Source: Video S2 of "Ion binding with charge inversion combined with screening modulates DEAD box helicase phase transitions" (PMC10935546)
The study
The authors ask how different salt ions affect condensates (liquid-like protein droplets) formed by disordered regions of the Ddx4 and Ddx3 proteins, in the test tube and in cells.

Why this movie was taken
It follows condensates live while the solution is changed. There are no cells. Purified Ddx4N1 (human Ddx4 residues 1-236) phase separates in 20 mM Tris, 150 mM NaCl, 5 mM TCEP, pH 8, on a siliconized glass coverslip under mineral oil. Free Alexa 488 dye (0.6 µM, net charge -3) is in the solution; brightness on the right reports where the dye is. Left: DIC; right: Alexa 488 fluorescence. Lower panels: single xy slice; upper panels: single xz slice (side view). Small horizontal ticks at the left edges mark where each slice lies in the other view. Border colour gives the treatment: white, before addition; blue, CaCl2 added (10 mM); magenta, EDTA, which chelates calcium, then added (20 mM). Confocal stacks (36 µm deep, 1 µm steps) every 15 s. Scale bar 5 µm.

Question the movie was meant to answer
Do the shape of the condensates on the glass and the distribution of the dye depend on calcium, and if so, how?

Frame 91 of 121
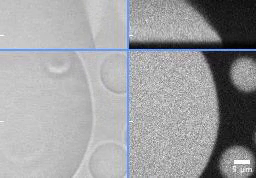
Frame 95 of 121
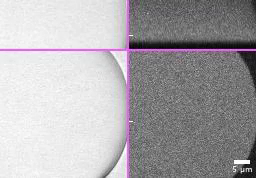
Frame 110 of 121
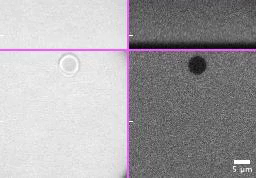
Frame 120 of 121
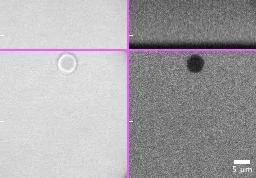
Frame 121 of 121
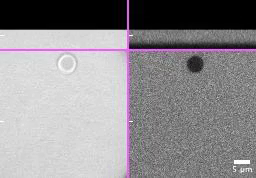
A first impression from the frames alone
The EDTA vacuole appears about where the body's contact line lay before its last advance. Seen: at frame 93 the body's upper edge crosses almost the place where a tiny DIC spot appears at frame 100 and a dark vacuole is obvious by frame 103. Between these times the body advances across this place with an outward-leaning wall. Inference: an overhanging edge could trap a pocket of solution, or a rough contact-line remnant, on the glass. The xy slice lies a little above the glass, so a pocket would stay invisible until it grew. Nucleation may then be heterogeneous, at a site left by wetting history, rather than random in the interior as the notes favour. The coincidence could be chance, and the slow drift of the vacuole by well under 1 µm is only roughly consistent with attachment.

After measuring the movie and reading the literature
Bubble near an old droplet edge: probably chance
After calcium was removed, one watery bubble appeared inside one large protein droplet within about 1 µm of where the droplet's edge had briefly been, but a single bubble near one of several moving edges is weak evidence, and bubbles formed earlier in the same movie lay mostly away from old edges.

This is one vacuole in one body after one EDTA addition. The tests that would settle its origin, the full z-stack at the site and repeat additions, cannot be run from this movie; the only xz slice misses the vacuole.

The first reader noticed that the vacuole lies where the body's edge had been at the first post-EDTA view. The pixels bear this out. The edge pulled back about 4 µm around EDTA addition, then moved out over the same ground at frames 94 and 95. A DIC spot rises above noise at frame 100 and a dark hole follows. The hole lies 0.14-0.25 µm from the frame-93 edge in early fits, 0.8 µm in the poor frame-100 fit. One detail is wrong: the vacuole moves 1.1 µm between frames 102 and 106, then returns.

The agreement means less than it seems. No landmark fixes the field after frame 95, and the vacuole's own travel exceeds the claimed match. Allowing 4 px, 8% of the field lies near the frame-93 edge and 24% near any edge from 91, 93, 94 or 95. The edge was also picked after the vacuole was seen.

Trapping gets little support. DIC shows nothing at the site in frames 95-99, although an earlier vacuole near the glass cast a DIC signal microns above itself. A submicron pocket could have been missed. Fluorescence profiles strongly disfavour a hemisphere or flatter cap, yet a nearly full sphere touching the glass fits as well as a suspended one.

The calcium step gives a partial test. At frame 20, 1 of 24 vacuoles lies within 1.6 px of an earlier droplet edge, against 25% of body area. Yet 23 of 24 lie inside former droplet footprints, against 54%. Looser detection gives 7 of 64 near edges and 47 of 64 inside. So those positions were not random either; they followed old interiors rather than old edges. That step is a different transition with spreading at a low contact angle, so it cannot disprove an edge effect for EDTA.

The simplest account, inferred rather than shown, is a composition quench: the large body held the wrong composition and dilute solution separated within it, as known in other condensates. The source text, Figure 7 and Figure S5 do not mention the vacuole and report a return to the initial state. A link to wetting history stays possible, at about 10%.

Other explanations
1. Pocket trapped by the overhanging re-advancing edge (about 10%).
- For: distance 0.1-0.8 µm; wall leans outward at frame 93, larger overhang at 94; this ground was re-covered between 93 and 94.
- Against: no pocket seen in frames 95-99, although a calcium-phase vacuole near the glass gave a DIC signal about 2.5-4.5 µm above it. A submicron pocket is not excluded. With a body angle near 100° (from the wall slope), an equilibrium glass pocket should be roughly a hemisphere, which the profiles disfavour strongly (inference).

2. Heterogeneous nucleation at a glass defect or contact-line residue (about 12%).
- For: near-full sphere touching glass fits as well as or slightly better than a suspended one; calcium vacuoles reach the glass in xz, and some keep their positions within about 1 px.
- Against: 1.1 µm motion, unless the stage moved; no defect seen beforehand. A defect need not relate to edge history.

3. Field shift or display artefact (under 3% for the vacuole). It is visible in both channels for over 20 frames. A shift after frame 95 cannot be measured and would alter the coincidence only.

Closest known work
Nearest: PMC9908939 (opened by keyword). Rapid composition change with slow diffusion nucleates dilute droplets inside large condensates. Same: kind of event, preference for large bodies. Different: cooling and other systems. Left as new here: one instance after calcium chelation in Ddx4, and an unproven link to an old edge.
PMC13159163 (opened by keyword): kinetics of dilute void nucleation in poly-rA condensates on cooling.
PMC10275875 (opened by keyword): enzyme-driven vacuoles in DNA droplets, radius linear in time; here R squared is about linear early.
PMC11919390 (opened by keyword): Ddx4N contact angles on siliconized glass and optical corrections; no vacuoles in passages read.
PMC12157721 (abstract only): advancing fronts trap air bubbles in coated films, an analogue of the proposed trapping.
No paper linking condensate vacuole position to earlier contact lines turned up in six searches.

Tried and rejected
Looked for an earlier pocket with small and large filters in DIC frames 95-99 and averages over 96-99. DIC null. Averaged fluorescence reaches -3.3 (small filter) but background reaches -4.3, so null; the DIC filter does find the spot at 100-101. Height from profiles: only hemispherical or flatter caps rejected; earlier versions failed. First calcium-vacuole tracking used wrong coordinates and was redone. Registering frames 95-121 from body corners failed. Edge memory tested with calcium vacuoles across thresholds: opposite sign; edge avoidance weakens in some settings (p up to 0.21 at frame 22), footprint preference stays. A coarse hole counter gave 0 holes in 9 of 10 sampled late calcium frames; it also misses the visible vacuole at 114 and 117, so it is not used as evidence.

